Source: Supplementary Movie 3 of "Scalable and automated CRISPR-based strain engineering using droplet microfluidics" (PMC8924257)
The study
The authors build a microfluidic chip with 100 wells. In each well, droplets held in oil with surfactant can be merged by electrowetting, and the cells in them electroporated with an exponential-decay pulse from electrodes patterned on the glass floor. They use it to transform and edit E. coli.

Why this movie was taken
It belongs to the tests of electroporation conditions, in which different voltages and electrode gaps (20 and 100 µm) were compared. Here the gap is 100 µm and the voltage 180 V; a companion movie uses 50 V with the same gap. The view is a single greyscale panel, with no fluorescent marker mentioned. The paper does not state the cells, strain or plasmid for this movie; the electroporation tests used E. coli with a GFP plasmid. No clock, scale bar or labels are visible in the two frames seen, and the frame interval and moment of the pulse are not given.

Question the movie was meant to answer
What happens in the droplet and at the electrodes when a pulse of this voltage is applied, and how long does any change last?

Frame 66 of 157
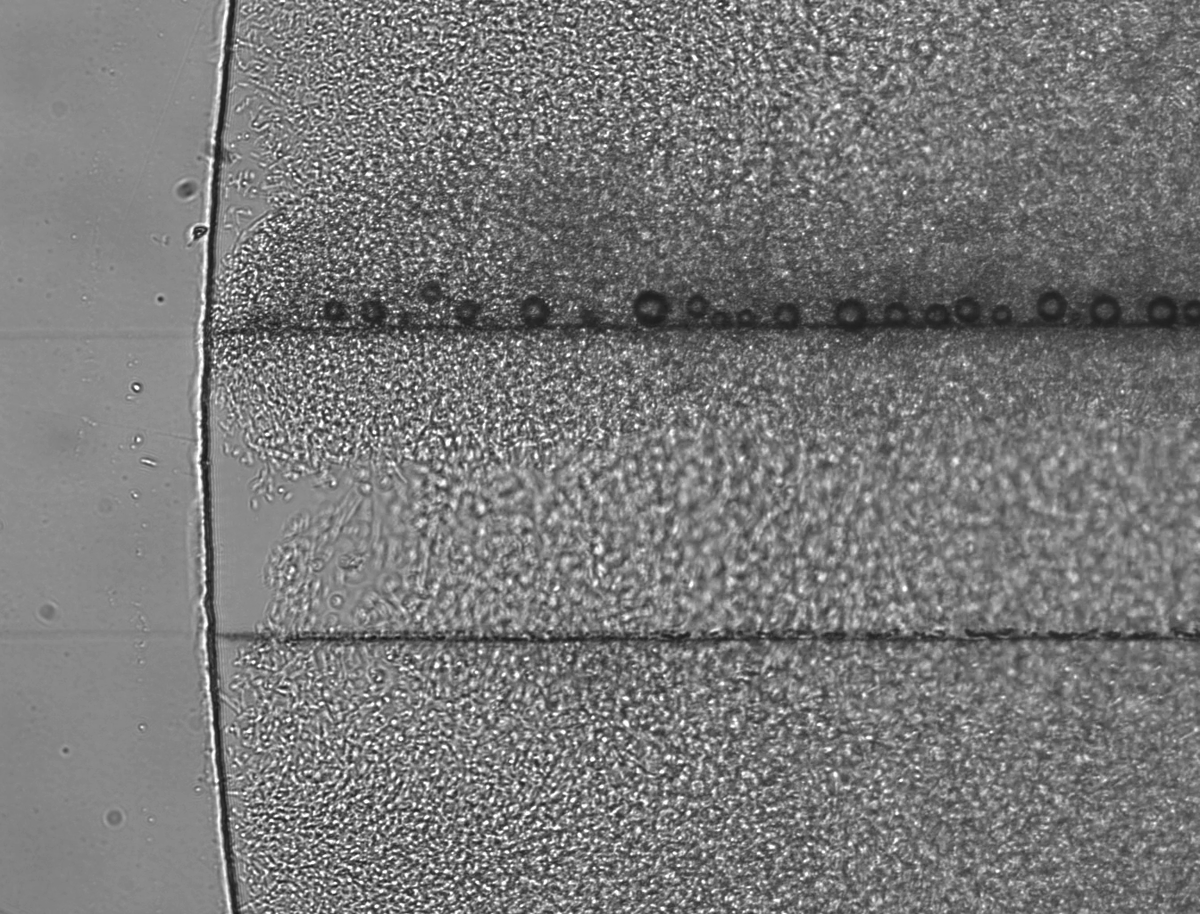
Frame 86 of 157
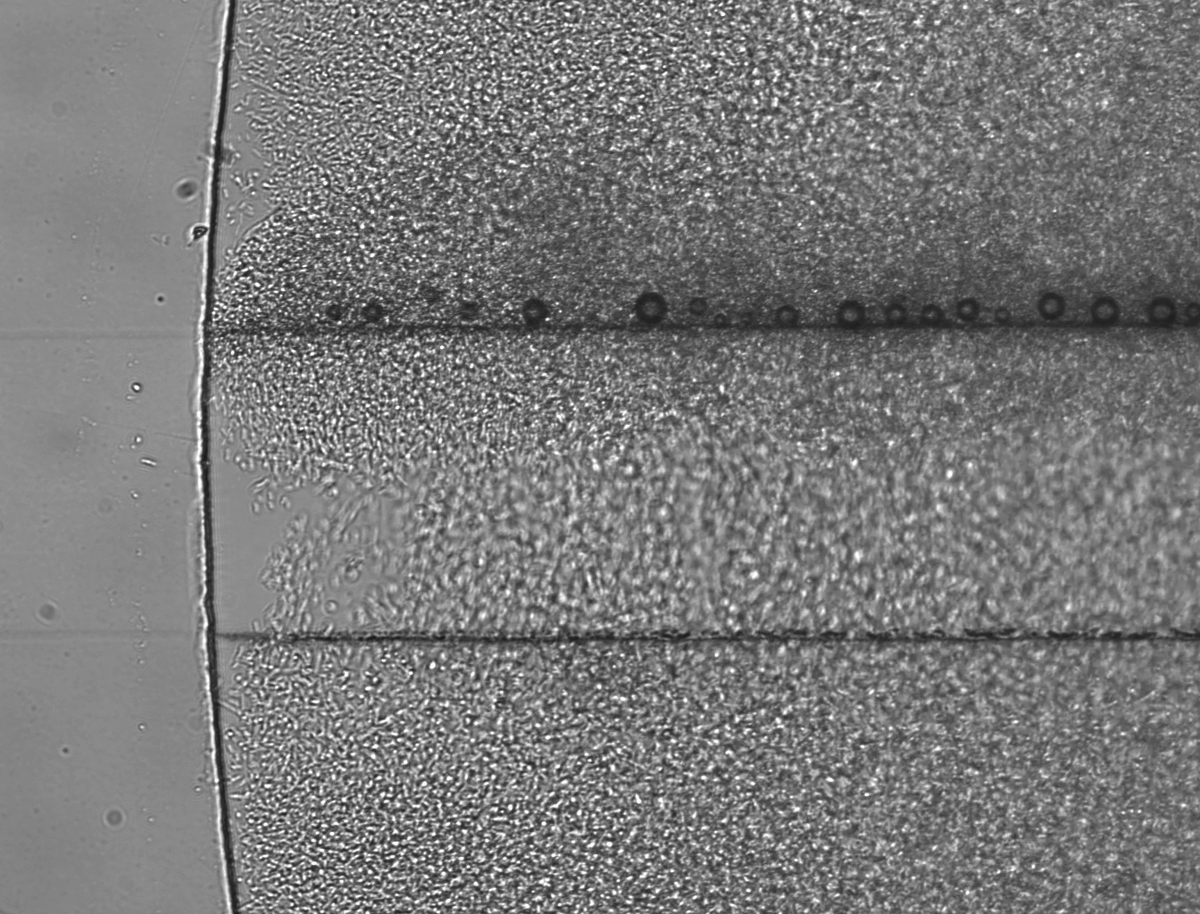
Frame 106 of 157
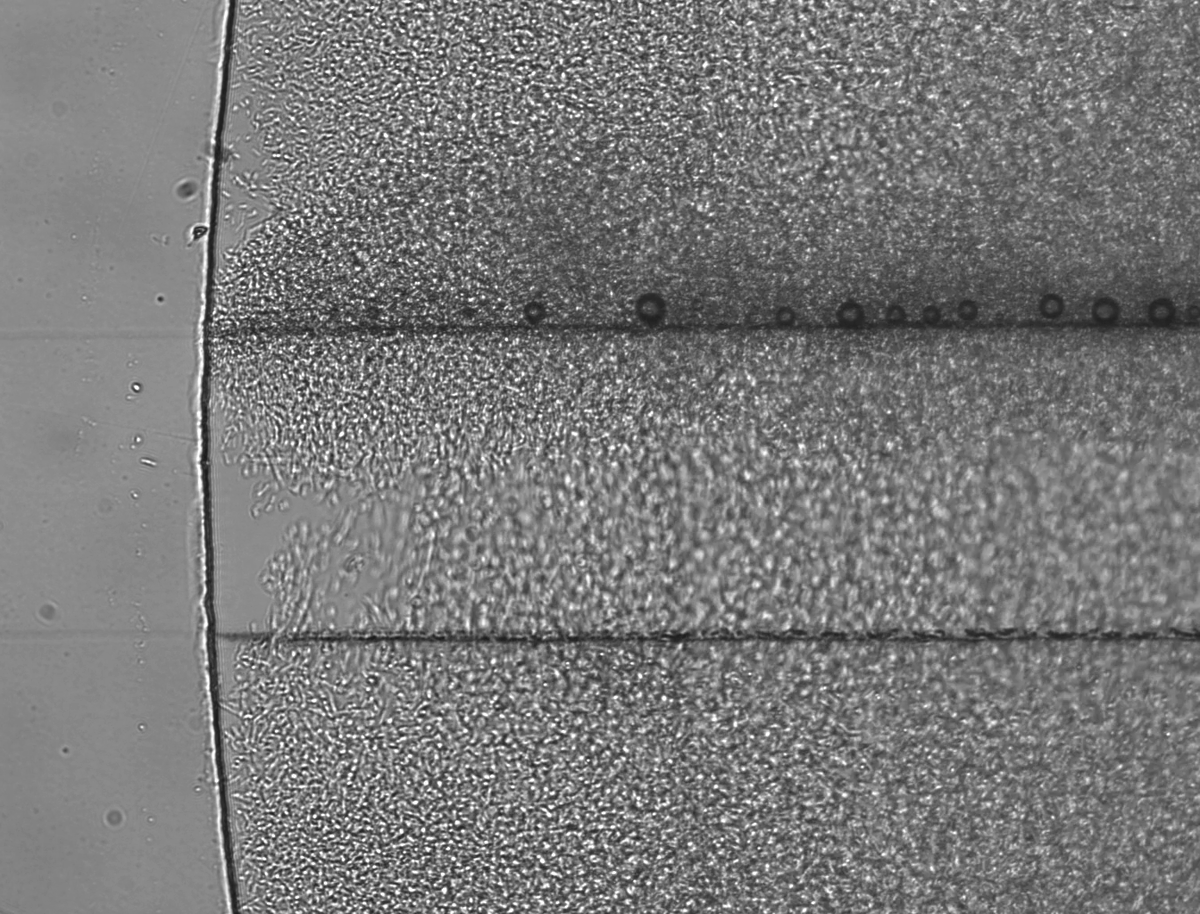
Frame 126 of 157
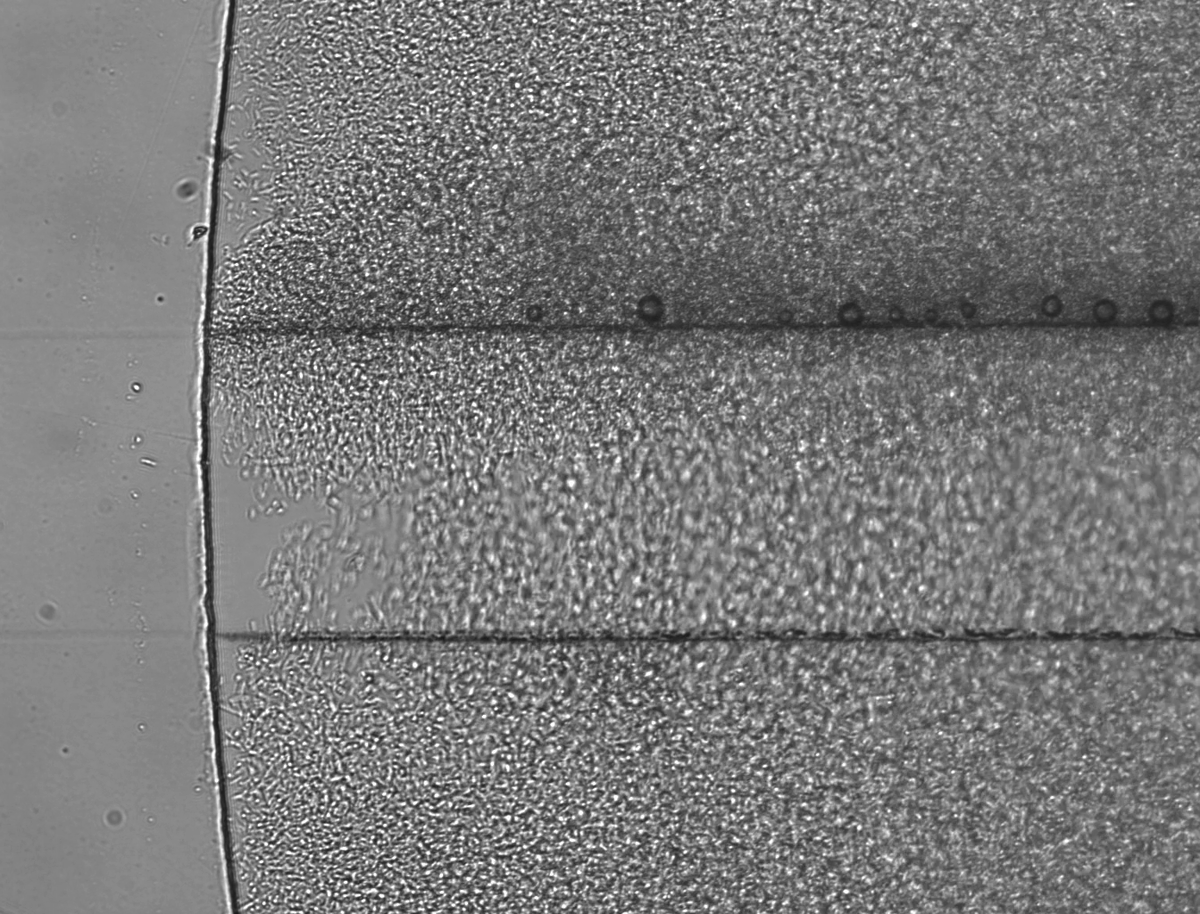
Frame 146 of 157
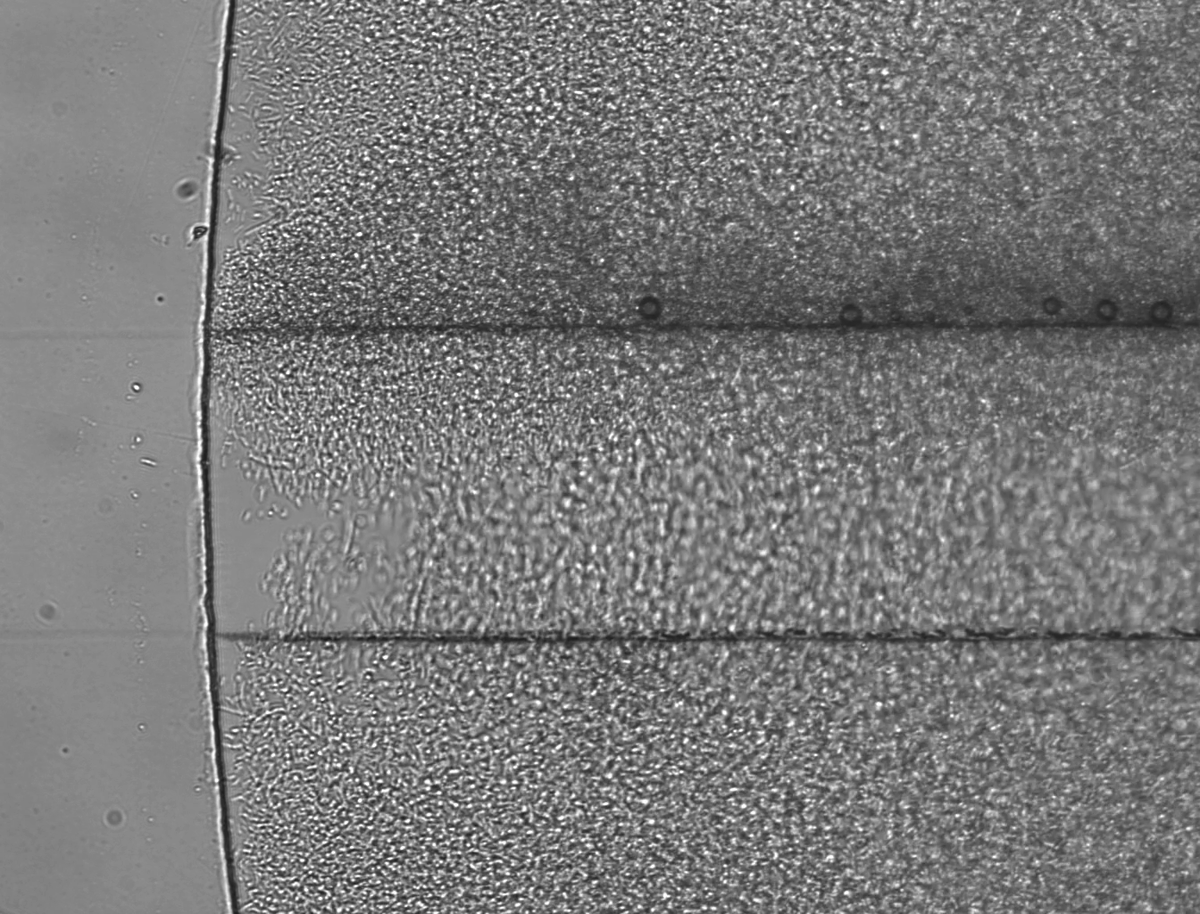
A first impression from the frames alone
Rods regain alignment across the gap after being disordered, with no visible new pulse. Seen: the pulse weakens order near the oil. From about frame 86 the rods turn back across the gap, and in the pale zone they exceed their pre-pulse order and form short chains. Known: rotational diffusion of passive rods removes order and does not create it. Inference: slow rotation alone could explain why the starting order persisted, but the recovery needs an aligning influence, such as a residual field from charged electrodes, dipolar chaining, crowding or slow shear. The recovery is therefore stronger evidence for a continuing torque than the steady pre-pulse pattern.

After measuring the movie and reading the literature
Bacteria realign seconds after an electroporation pulse
In one droplet filmed after a 180 V pulse, E. coli-like rods in the part of the electrode gap nearer the droplet edge lost their common direction and then, within about 12 seconds, pointed from electrode to electrode again, with no second pulse visible and for a reason that is not known.

What cannot be tested comes first. There is one 180 V pulse in one droplet, no voltage record, no shorted-electrode or dilute control and no depth information. The cause of the recovery is therefore open.

Rod-shaped bacteria turn in an electric field, and the 50 V companion movie shows it: texture in the gaps is nearly isotropic before the pulse, aligns across the gap within one frame, and then decays. Only 15 of 180 gap tiles end more ordered than just after the pulse. Those cells were not scrambled, so this is not a fair control for recovery.

At 180 V the rods are already aligned before the pulse, steadily for 44 frames, perhaps from an earlier pulse or a standing field (inference). The pulse raises order at coarse scale, clears a pale zone and starts a flow of 1.3 px per frame. Order near the positive edge and oil then collapses. It later returns in 40 of 54 tiles of the left gap and 28 of 42 of the middle gap; among tiles that had lost order, 32 of 38 and 23 of 28 regain some. Mean left-gap order goes 0.143, 0.076, 0.164. One long chain, the only one measured, turns from about 34 to 7 degrees.

Much goes against the wider claim. The right gap, most of the coarse pale zone, does not recover: 21 of 48 tiles rise and 8 of 23 losers regain. A box beside the oil in the lower gap shows no clear recovery, and none at coarse scale. Order above the pre-pulse level is clear only in a narrow band; over whole zones it is not established. New chains are not shown, since the chain was there from frame 60.

Focus alone does not explain it: the trend survives adjustment for sharpness, although the two correlate at fine scale, and blurring shifts early and late frames alike. Zones over the electrodes do not rise. Mean flow has the wrong sign, but finer flows are unmeasured.

The first reader is right that diffusion of independent in-plane rods cannot build order. A continuing torque does not follow. Rods tipped out of the plane may have lain down again, and early cell positions are forgotten within about 15 frames, so crowding or exchange of cells is possible. A residual field should act all along the same electrode pair and fade; the recovery is patchy and grows to 12 s.

The paper and SI Fig. 1 discuss bubbles only. Electro-orientation is known; what remains new is the partial regain of order after one pulse.

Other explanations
1. Rods lying back down (about 0.3). For: round, end-on or defocused cells early; local coherence in the fringe rises 0.44 to 0.54 along with alignment. Against: over-45-deg texture falls and one in-plane chain turns about 27 deg (n = 1). Not excluded; no depth data.
2. Crowding, alignment by neighbours, or exchange of cells (about 0.3). For: early structure in the band is forgotten within about 15 frames (correlation -0.02), so the cells measured early and late need not be the same; recovery is patchy. Against: mean drift is only about 9 px over frames 61-156. Not excluded.
3. Flow (about 0.07). For: motion toward the middle of the gap while bubbles shrink. Against: mean strain in the left gap is vertically compressive, about -0.08 summed, the wrong sign, with rotation about 1.4 deg in frames 61-82. Flow finer than the 64 px windows is untested, and fast early motion may be mis-tracked.
4. Focus, compression or uneven frame timing (about 0.04 for the whole effect). For: correlation dips at frames 82 and 86 coincide with the steepest rise; A correlates with sharpness 0.58-0.75 at fine scales. Against: adjusted trend and blur test, electrode zones do not rise.
5. Second weak pulse (about 0.04): no bubbles or jump seen; a low voltage would leave none.
6. Regression to the mean from picking the low point: cannot explain all, since in the right gap only 8 of 23 losing tiles regain, against 32 of 38 on the left.

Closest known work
Nearest opened: PMC6444996: Euglena align with a 0.5 MHz AC field between electrodes and swim randomly without it; cites E. coli electro-orientation (Choi 2006, not opened). Same: elongated cells turn along the field between electrodes. Differs: field on, motile cells, no pulse aftermath.
PMC6001685 (opened): theory of electro-orientation torque, AC, single cell.
PMC6187656 (opened): pearl chains and ellipsoid alignment with field on.
PMC6835232 (opened) and PMC4759816 (opened): bacterial electroporation chips; passages searched do not report cell orientation.
PMC8924257 (source, opened).
Left as new: only the loss and partial regain of order in the seconds after one pulse. Alignment by the pulse is a known effect. Nine searches of open titles and abstracts found no report of the regain; older electro-optics work is poorly covered.

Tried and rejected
Global focus change as sole cause. Mean extensional or rotational flow. Regression to the mean as sole cause. A whole-gap effect: rejected, right gap 21 of 48. General over-recovery: rejected outside the narrow band. Built-in alignment by the chip: Movie 2 gaps nearly isotropic before its pulse. Pre-pulse upward trend: not shown, CI spans zero. First focus script gave no output, rerun smaller.

